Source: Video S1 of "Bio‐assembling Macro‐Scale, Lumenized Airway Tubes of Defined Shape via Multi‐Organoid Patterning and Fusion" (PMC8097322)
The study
The authors grow airway organoids (fluid-filled epithelial cysts) from single adult mouse tracheal basal stem cells in Matrigel, take them out of the gel at day 12, and test how groups of organoids behave and interact under different culture conditions.

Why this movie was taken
It belongs to live imaging of small clusters of organoids (8–12 placed less than 80 µm apart in a small compartment), compared between floating culture, medium with 20% Matrigel, and full Matrigel. This one is the floating condition: Matrigel-depleted, medium only. It is a single greyscale transmitted-light view with no fluorescent marker; mouse genotype is not stated. The on-screen label changes from Interval-1 to Interval-2, so the film joins two recording periods and the view may change at the join; whether the printed clock includes any gap between them is not stated. The clock runs from 00:00:00 to 39:30:00 (h:min:s) over 159 frames, on average about 15 min per frame. Scale bar 50 µm.

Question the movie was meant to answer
What do closely spaced organoids, and the cells at their surfaces, do over time when they are cultured without surrounding gel?

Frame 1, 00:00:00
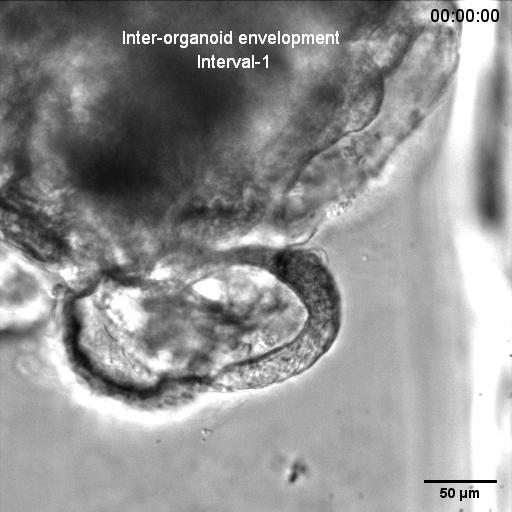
These airway organoids are hollow epithelial cysts, each grown from one tracheal basal stem cell. In this type of culture, basal cells usually line the outside and grip laminin-rich matrix through integrins, while secretory and ciliated cells face the lumen. Tight junctions seal the wall, so fluid and mucus collect inside. Taking away the gel leaves the basal surface facing medium, with little to hold on to except residual matrix, the cells' own secreted matrix, or a neighbouring organoid. The experiment asks what those surface cells then do; the authors' on-screen label calls it envelopment.

At the start, the organoids are still separate epithelia but already touch. The smaller cyst, about 190 µm long, keeps a continuous wall, roughly 25 µm thick at its free end, around a lumen holding uneven material, probably mucus and shed cells. It lies against a much larger organoid or group, too thick to resolve internally, whose edge shows a pale outer layer beside a sharp inner boundary. That layer could be its epithelial wall or a sheet already spread over it. At both ends of the contact, thin material bridges the notch, possibly early cell protrusions or matrix remnants. One still frame cannot show whether the surface cells are moving.

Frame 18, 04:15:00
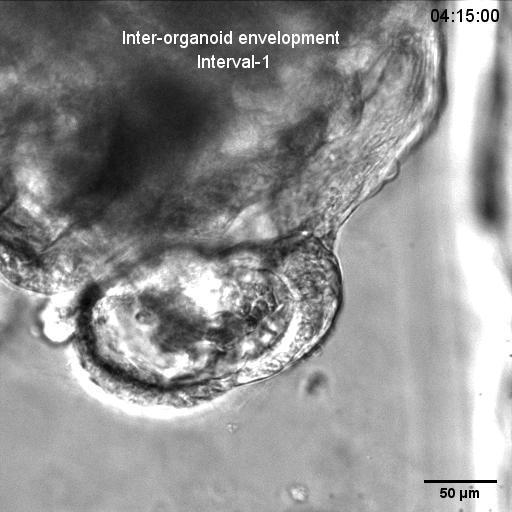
The two organoids are turning a simple contact into a shared surface. At the free end of the contact, the notch stays open for the first hours, then narrows. By 04:15 it has closed: the cyst's rounded shoulder is drawn up to the larger organoid, and one smooth, concave edge runs across both. That shape suggests tissue under tension, probably surface cells that have gripped the neighbour through cadherins or residual matrix and are pulling. Widening adhesion between the two walls could give the same outline, and no individual cell can be followed across.

The larger organoid's pale outer layer now shows fine striations running along its edge toward the junction, as stretched, aligned cells would, which favours a cellular layer but does not separate wall from overlying sheet. Rounded, bright material, probably shed or dying cells, gathers at the opposite notch. The cyst keeps its wall and open lumen, so the organoids have joined at their surfaces without visibly merging cavities. Round cells in the lumen come and go with focus.

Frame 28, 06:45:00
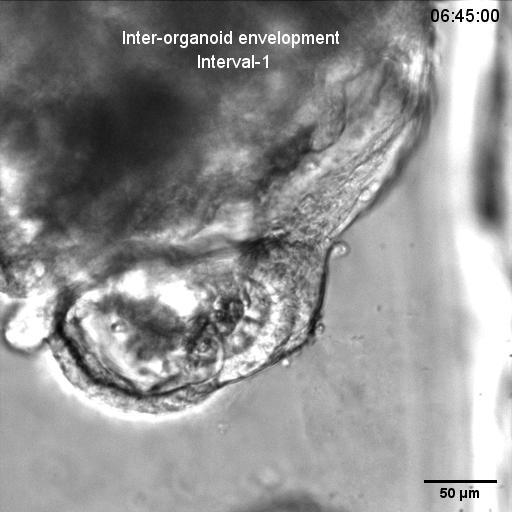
The joined organoids now behave as one mechanical unit. Over 2.5 hours the cyst and its large neighbour shift together by roughly 10–15 µm, while the chamber edge stays put, so their contact holds. This movement may be active remodelling, or passive drift or rotation in the gel-free medium.

At the free end of the contact, the tissue keeps spreading the join. The cyst's rounded shoulder flattens into a nearly straight edge, and the boundary beneath it blurs into granular tissue continuous with the larger organoid. Actomyosin tension in cells attached to both surfaces would explain this, though tilt or focus could contribute, and no cell can be followed crossing. The larger organoid's outer layer shows longer striations running toward the junction, consistent with cells stretched along that pull.

A rounded body, probably a bleb or shed cell, appears at the junction by 05:00 and stays there. The bright material at the opposite notch also remains attached. The cyst keeps its length, wall and lumen, so joining remains confined to the surfaces.

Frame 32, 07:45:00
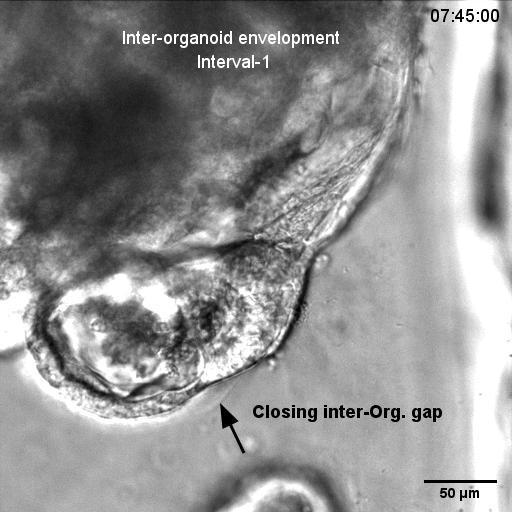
A third organoid is now closing in on the joined pair. Its rounded edge advances about 20 µm in an hour, cutting the open gap to the cyst from roughly 85 to 65 µm, which is probably the gap the authors' arrow marks. The joined organoids move about 14 µm in a different direction while the chamber edge stays put, so a simple stage shift cannot explain both. With no gel to anchor them, the organoids may be drifting or rolling. Alternatively, cells or matrix strands joining them outside the focal plane may be contracting and drawing the group together; no link across this gap is visible.

The existing join survives this faster movement. Its smooth outer edge, the striated layer of the larger organoid and the rounded body at the junction all travel together, as expected of firm adhesion. The cyst keeps its wall and lumen, and the shallow dent in its outer face barely changes. Granularity inside varies with focus, so it does not show cell rearrangement.

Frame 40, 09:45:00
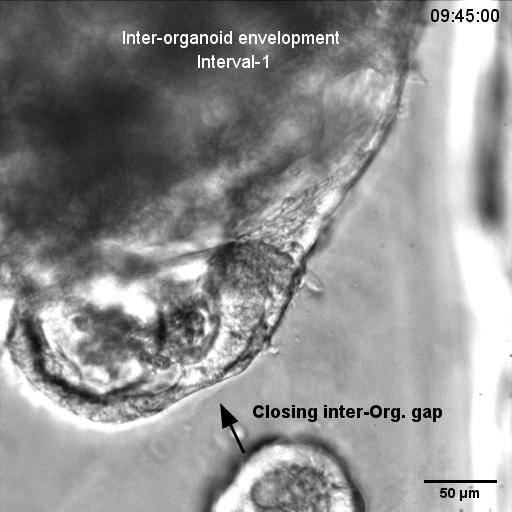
The organoids are drawing closer, while the surface across the joined pair tightens. The third organoid, now visibly a cyst with a grainy core that is probably luminal contents, advances about 20 µm in steps, with a clear move between 08:00 and 08:30. The gap falls to roughly 50 µm. The pair shifts about 13 µm sideways, and still no link crosses the gap, so drift or out-of-focus traction both remain possible.

Along the pair's free side, the angle between the organoids straightens and a continuous outer layer runs from the larger organoid onto the cyst. From 08:30, a rounded, granular mass shows beneath it at the junction. This favours a surface sheet under tension enclosing tissue, though rotation may have exposed the mass. Small tapered projections now stick out of this edge, possibly protrusions, loosening cells or matrix remnants.

The cyst keeps its wall, but a rounded body beside the main lumen is clearer, either a second compartment or a cell clump.

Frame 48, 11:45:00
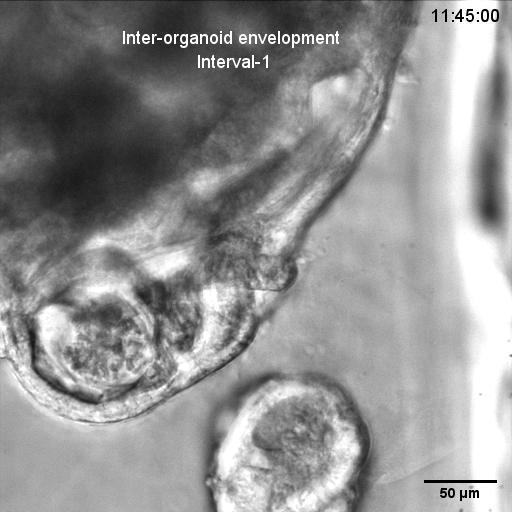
The third organoid makes its fastest approach yet, then slows as it nears the pair. It barely moves until 10:00, covers roughly 35 µm in the next hour, then only about 10 µm by 11:45, leaving a gap near 20-25 µm. The pair moves much less, about 8 µm sideways. This looks more like traction on the third cyst than shared drift, probably from cells or residual matrix outside the focal plane, but no tether to the pair is visible and rolling in the medium remains possible.

At the pair's junction, the granular mass that lay beneath the outer layer emerges from 11:00 as a rounded bulge. Tension may be squeezing tissue out, or rotation may be exposing it. Either way, the earlier reading of a surface sheet enclosing this mass is weakened.

The cyst now shows a sharply rounded compartment with granular contents beside a second body, favouring an internal partition, although tilt or focus could sharpen it. Its outer wall stays intact.

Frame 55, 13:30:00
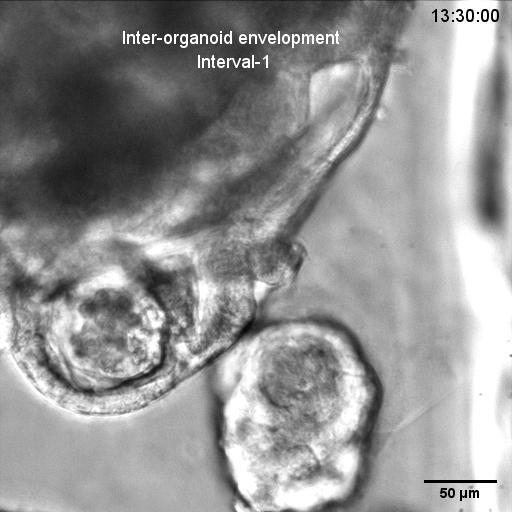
The third cyst reaches the joined pair, turning a two-organoid assembly into a probable three-way contact. It hardly moves until 12:15, covers roughly 25 µm by 13:00, then slows, and by 13:30 its outline abuts the smaller cyst, although the two could still overlap at different heights. Its grainy core keeps the same orientation, so it slides more than it rolls, which weakens the rolling explanation. Traction by out-of-focus cells or matrix remains likely, with drift still possible. A fine strand on its far side travels with it, probably residual matrix or mucus, and so is not what pulls it inward.

The pair is also tightening. The larger organoid's edge draws in roughly 10–15 µm and becomes more concave, its striated layer looks like a taut band, and the smaller cyst shifts a few micrometres toward it. Contractile surface tissue could do this, or rotation. The junction bulge now protrudes further, with a ragged tip. Neither cyst's wall has visibly opened.

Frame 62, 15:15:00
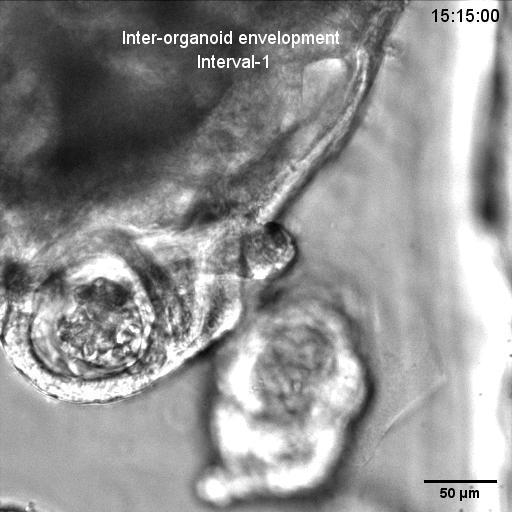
The third cyst has probably become mechanically coupled to the pair. Its main body moves about 12 µm, in nearly the same direction and by about the same distance as the smaller cyst, and their outlines stay close. This fits adhesion, though a shared drift in the medium would look similar. The focus changes between frames, and near 15:00 the cyst is at its blurriest while the pair is sharp, so it probably lies at a different height and the apparent contact may partly be overlap. A knob at its far end swings roughly 20 µm, yet the grainy core turns by less than about 10°, so the cyst is still mainly sliding, with a slight tilt or turn. The far-side strand pivots without clearly following the cyst, which weakens the idea that it travels with it.

The junction bulge loses its ragged tip and rounds up into a compact mass, as cohesive or contracting tissue would, although focus contributes. It stays attached to the larger organoid, whose striated edge remains taut. The smaller cyst keeps its wall and internal compartment. No cell sheet visibly crosses onto the third cyst.

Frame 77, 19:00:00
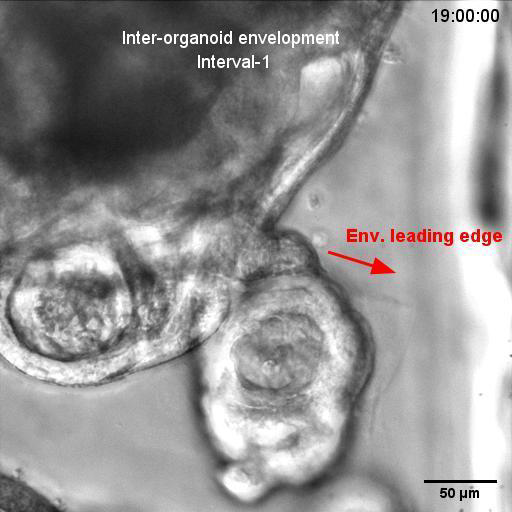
The joined pair now appears to be extending surface tissue onto the third cyst. Until about 17:00 the junction bulge stays compact. By 17:45 it leans toward the cyst, by 18:30 it broadens against the cyst's shoulder, and by 19:00 it has closed the notch, so one dark outline runs from the larger organoid onto the cyst's outer flank. The authors mark it as the envelopment leading edge, so it is probably a cohesive, migrating cell front. Its cells may be using the cyst's exposed basal surface as a substrate in the absence of gel. The flank already carries a rounded lobe at 16:45, before the front reaches it, so the dark rim further along is probably the cyst's own wall.

The front also gains a link. The faint far-side strand's outer corner swings about 55 µm toward the front, and from about 17:30 a second arm runs from that corner, meeting the front's edge by 18:30. The strand is therefore the edge of a thin film hung between front and flank, either residual matrix or mucus or a very thin cell extension.

The third cyst slides roughly 15 µm, mostly alongside the smaller cyst and in its direction; it closes only about 5 µm on the neck. Its lumen comes into sharper focus. Both cysts' lumens stay separate.

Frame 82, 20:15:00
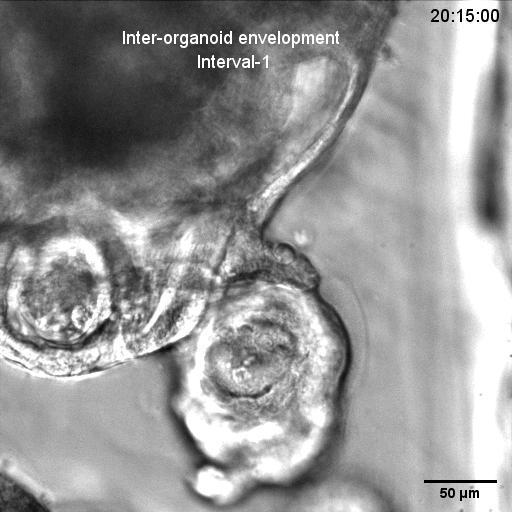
The surface tissue is working its way over the third cyst's shoulder, with the cyst probably being drawn beneath it. The cyst moves steadily about 17 µm toward the pair's side while the front's tip shifts much less, so the tip lies roughly 15 µm further over the cyst. The front lengthens less, so crawling alone does not explain the gain. Front cells gripping the cyst's basal surface while contractile tissue behind them pulls would fit. The whole pair shifts the same way by about 10–15 µm, so shared drift or cyst rotation could contribute.

The thin film between the front and the cyst's flank is being taken in: its corner, about 40 µm off the flank at 19:00, flattens to a smooth arc 10–15 µm away by 20:15. It moves more than the cyst does, as slack film would if the front or flank hauled it in or it shrank elastically.

The front is now a granular wedge ending in a distinct step, with rounded, cell-sized bumps on its surface. The dark rim continues beyond that step, so it is the cyst's own edge. A dark boundary still separates wedge from cyst, and both lumens remain separate, favouring overlay without fusion.

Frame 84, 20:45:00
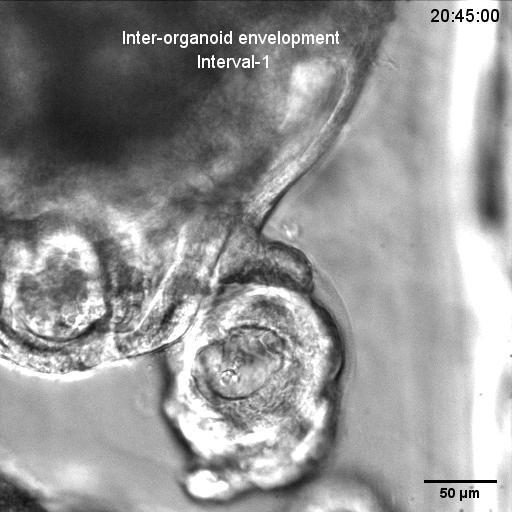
The front has stopped gaining ground and is holding onto the third cyst. Over this half hour its tip and the cyst move together by about 5 µm, in the same direction as before, so the step keeps its place on the cyst's shoulder. That is what firm adhesion would produce, though shared drift would look the same.

The front's free surface changes more: its separate, cell-sized bumps give way to one smooth, rounded lobe that ends in a blunt overhang. Cohesive cells contracting or packing together could round it up this way between advances, although focus varies here and may hide the bumps.

The thin film outside the cyst's flank, one end of it still at the front's tip, is drawn in further, to within about 10 µm of the flank. It may be residual matrix or mucus, or a very thin cell extension, and cannot be counted as new cellular cover. The cyst's lumen, outlined more sharply with a small round body inside, stays closed off from its neighbours.

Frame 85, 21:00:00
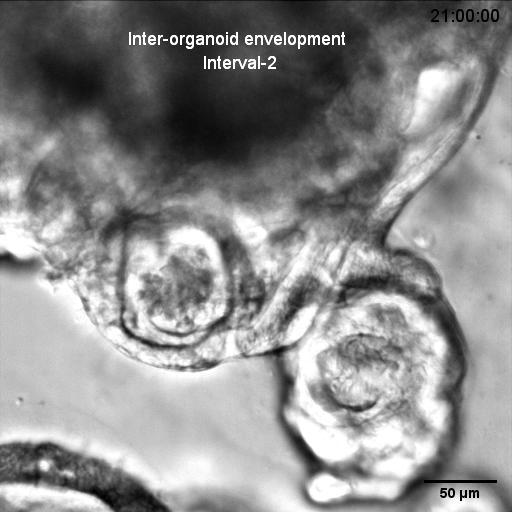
The front is holding its grip on the third cyst across the switch to Interval-2. The field has been recentred and refocused, and the real gap is unknown, so the whole-view displacement is not organoid movement. Relative to one another, the larger organoid, junction and both cysts keep nearly the same spacing, so the assembly stays together. The front's tip is still on the cyst's shoulder, but its blunt overhang now grades into the cyst's flank. Front cells may have flattened onto the surface, though the cyst's blurrier lumen shows that focus also changed, so I would not count this as an advance.

The wider view shows the smaller cyst's rounded compartment bounded by a dark line, with a granular outer layer curving around its free side and continuing toward the larger organoid. This resembles a cyst already wrapped by neighbouring tissue, so my "internal partition" reading is less secure. Its lumen remains closed. Another thick-walled organoid lies nearby, still separate.

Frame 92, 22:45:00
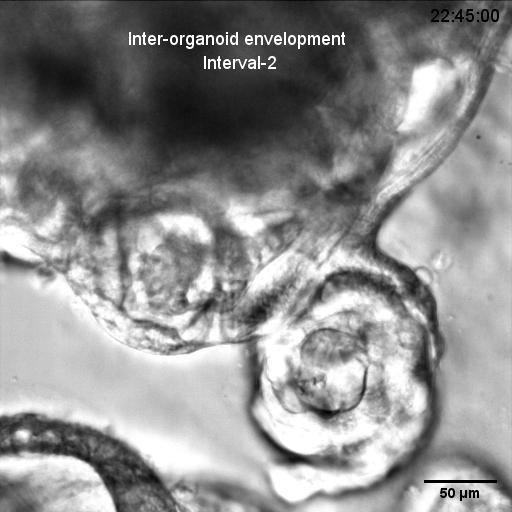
The surface tissue has resumed its advance and now covers part of the third cyst's flank as a thin layer. It changes little until 21:30. Its blunt lobe then flattens, and a tapered edge reaches roughly 35–40 µm further along the flank, mostly by 22:30. A pale seam increasingly separates this layer from the dark edge beneath, supporting my view that the rim was the cyst's own surface. Sharper focus may exaggerate the advance by revealing existing cover.

Leading cells are probably spreading by lamellipodia and integrin adhesion on the cyst's basal surface or its residual matrix, while cell-cell junctions pull followers along. The cyst also slides about 20 µm toward the pair, further than the junction's 8 µm, and its far end swings more, so contraction and some rotation probably assist.

The smaller cyst shifts about 10 µm toward the larger organoid. The third cyst's lumen still looks enclosed and separate, favouring wrapping over fusion.

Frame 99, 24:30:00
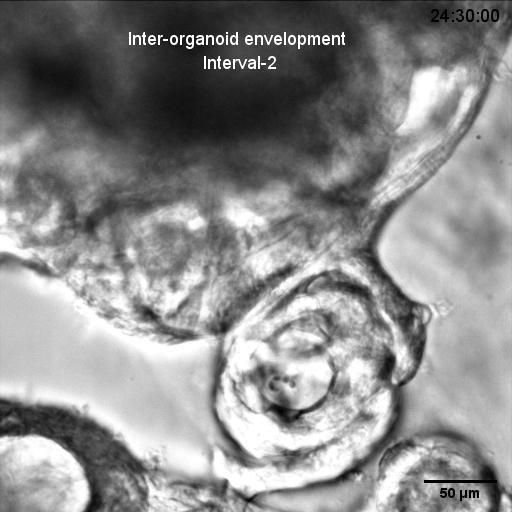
The surface tissue is creeping further around the third cyst and piling up behind its edge. From about 23:30 to 24:15, the thin layer becomes a granular lobe roughly 15–20 µm thick, whose tip hooks in against the flank about 15–20 µm further along the cyst. A rounded body on its outer face travels roughly 20–25 µm toward the tip while the junction barely moves, so the tissue itself is advancing and not merely coming into focus. Leading cells are probably gripping the cyst while followers crowd in faster than the edge can spread, or the front is contracting. The pale seam persists, so adhesion behind the tip may be patchy.

The cyst slides about 20–25 µm under the smaller cyst, beneath a striated band that may be tissue covering its other shoulder. A separate thick-walled organoid shifts a similar distance the same way, so this slide is weaker evidence for traction than I suggested. The third cyst's lumen remains enclosed.

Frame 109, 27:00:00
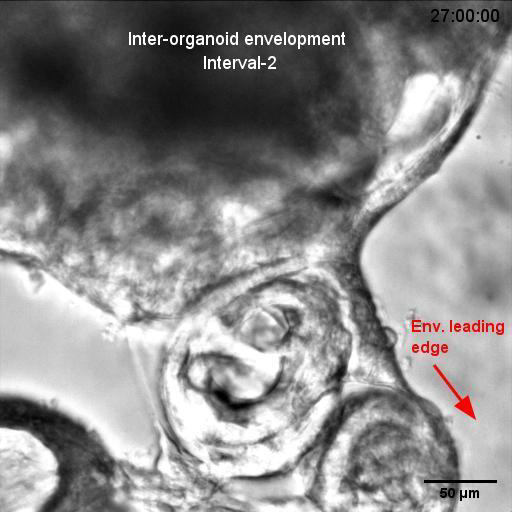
The surface tissue now reaches past the third cyst and attaches to a fourth. By about 25:00 a fine strand runs from the front's blunt tip toward the fourth cyst, before their bodies meet, probably a cell protrusion or residual matrix pulled taut. The fourth cyst moves in by roughly 45 µm over the interval, about 10 µm of it by 25:15 and faster after 25:45. Between 26:30 and 27:00 the front's lobe stretches into a straight, tapered band ending on the cyst's shoulder. Cells anchored at both ends and contracting would pull the cyst in and straighten the band this way. The third cyst moves about 35 µm and the thick-walled organoid about 20 µm. Fibrous tissue now joins those two at the third cyst's far end, so their shared movement may be group-wide pulling rather than drift.

The front spans a pale, roughly triangular space between the two cysts instead of hugging the third cyst's flank. The authors place the leading edge beside the fourth cyst's outer flank, though the dark rim there could still be the cyst's own wall.

The smaller cyst's outline can no longer be picked out after about 25:45, and its convex free edge has flattened into the larger organoid's margin. Thickening cover or a change of height could hide it; this does not show its lumen opened. The third and fourth cysts' walls remain distinct.

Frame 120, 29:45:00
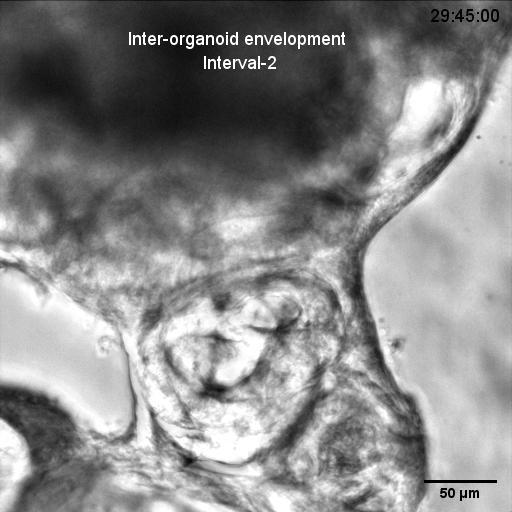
The surface tissue is consolidating into one tight wrap over the third and fourth cysts. The pale triangle between them fills with granular tissue from about 27:30, and the seam behind the front thins until it is hard to trace by 29:15. That suggests cells moving in or pressing into close adhesion, though softer focus may hide part of the seam. One smooth, dark, concave edge now runs from the larger organoid onto the fourth cyst's flank, where a small step and oblique folds probably mark tissue lying over its wall.

The fourth cyst moves about 20 µm and the third about 15 µm, mostly before 28:30. The thick-walled organoid shifts about 20 µm the same way, so shared drift or group-wide pulling fits better than traction by this front alone.

On the opposite side, the faint strand reaching toward the thick-walled organoid becomes a clear, curved band from about 28:45, possibly a second tissue bridge under tension. A dark boundary still separates the two cysts, so there is no sign of lumen fusion.

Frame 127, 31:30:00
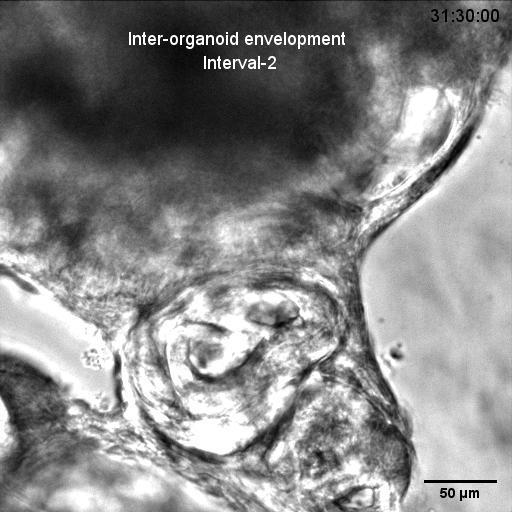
The assembly is compacting from both sides. The fourth cyst draws in by roughly 10–15 µm while the neck of the front moves only about 6 µm, and its near shoulder presses into the third cyst, whose side flattens. The band over them straightens and shows long, fine striations, as cells stretched along tension would, though focus varies. The earlier step on the fourth cyst's flank gives way to a thin, tapered edge ending about 15–25 µm further along, so leading cells are probably spreading while tissue behind them contracts.

On the opposite side, the thick-walled organoid rises about 20–25 µm toward the large one. The curved bridge between them shortens from about 75 to 45 µm, and the pale slit between bridge and third cyst narrows without closing. That supports a contractile tissue bridge drawing up against the cyst, although rotation could contribute. Rounded, probably shed cells cling nearby. The larger organoid's centre also goes on darkening and passes about a quarter less light than at 21:00 while the medium stays equally bright, probably because tissue is thickening in the light path.

The third cyst's nested contours may be its wall plus new cover. The boundary with the fourth cyst persists, so I see no lumen fusion.

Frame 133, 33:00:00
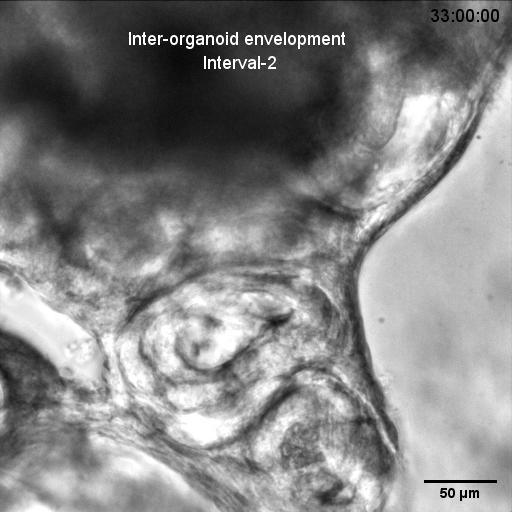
The surface tissue is holding the third and fourth cysts under one cover while the cluster keeps compacting. The fourth cyst draws in by roughly 10 µm, and its domed shoulder presses against the third, whose side bends into a deeper curve. The front's tip travels with the cyst instead of gaining clear ground, as firmly attached cells would while the tissue behind them contracts; group drift may add to this.

From about 32:30 a pale seam runs between the outer band and the fourth cyst, ending near a blunt tip on its flank. This is the best evidence so far that the dark rim there is a separate covering layer, not simply the cyst's own wall. The seam may be a fluid-filled cleft where adhesion is incomplete, although focus affects its sharpness.

On the opposite side, the thick-walled organoid moves about 10–15 µm nearer and its gap narrows. A striated band beneath the third cyst looks taut, so a second bridge probably helps. The boundary between the cysts persists, with no sign of lumen fusion.

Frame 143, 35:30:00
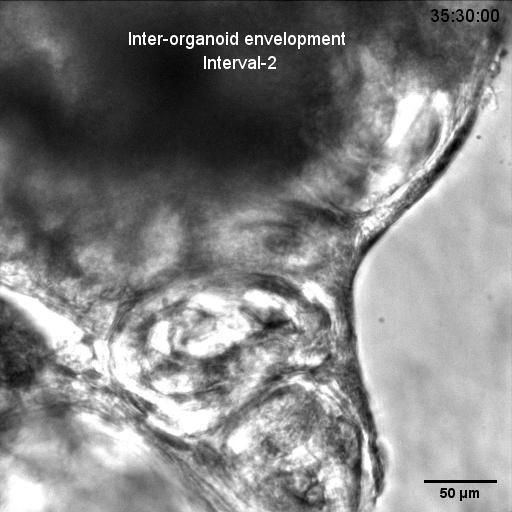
The front is advancing over the fourth cyst again, after mostly holding its grip in the previous interval. Its tip goes roughly 25–30 µm further along the flank, in steps, while the cyst's domed shoulder shifts only about 10 µm. Drawing the cyst under the front therefore explains little of the gain. Leading cells probably spread on the cyst's basal surface, as on the third cyst. The pale seam moves down with the tip and still separates a thin outer layer from the cyst, strengthening the case for real cover. The flank also draws inward by several micrometres, so the cover probably contracts as it extends.

On the opposite side, the thick-walled organoid moves about 20 µm closer, and its gap to the large one shrinks from roughly 40 to 15 µm, consistent with continued pulling by the second bridge, though rotation could add.

The third cyst's internal folds look harsher mainly through changed focus. A boundary with the fourth persists, so fusion of their lumens remains unsupported.

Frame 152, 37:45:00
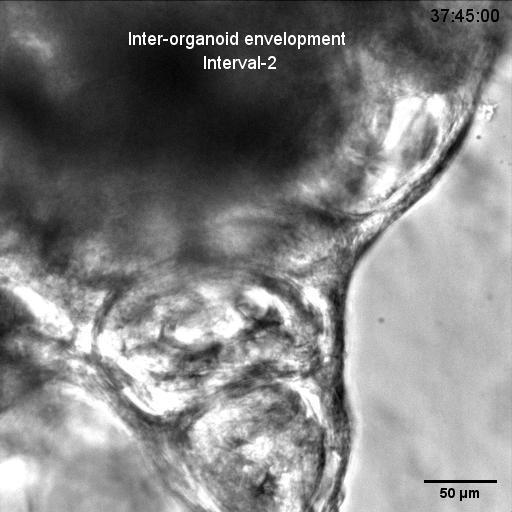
The cover is now tightening over the fourth cyst more than it is visibly extending. The cyst moves about 25 µm sideways, further under the cluster, and its covered flank draws inward by roughly 15–23 µm. The movement runs at a steady 10–15 µm per hour from 35:30 to about 37:15, then slows. The neck of the front moves only about 5 µm or less, so the flank straightens from an outward slope to a nearly vertical edge. Contracting surface cells that grip the cyst would do this, although rotation or pulling from the far side could add to it.

The outer layer looks slightly thicker along the flank, as a shortening sheet would, and the pale cleft beneath it persists, supporting a separate cover with incomplete adhesion. Its tip reaches the limit of view, so further spreading cannot be judged.

The third cyst moves about 8–10 µm and flattens slightly, consistent with compression. The band on the opposite side shifts the same way and its pale slit narrows. A dark, striated boundary still separates the two cysts, so lumen fusion remains unsupported.

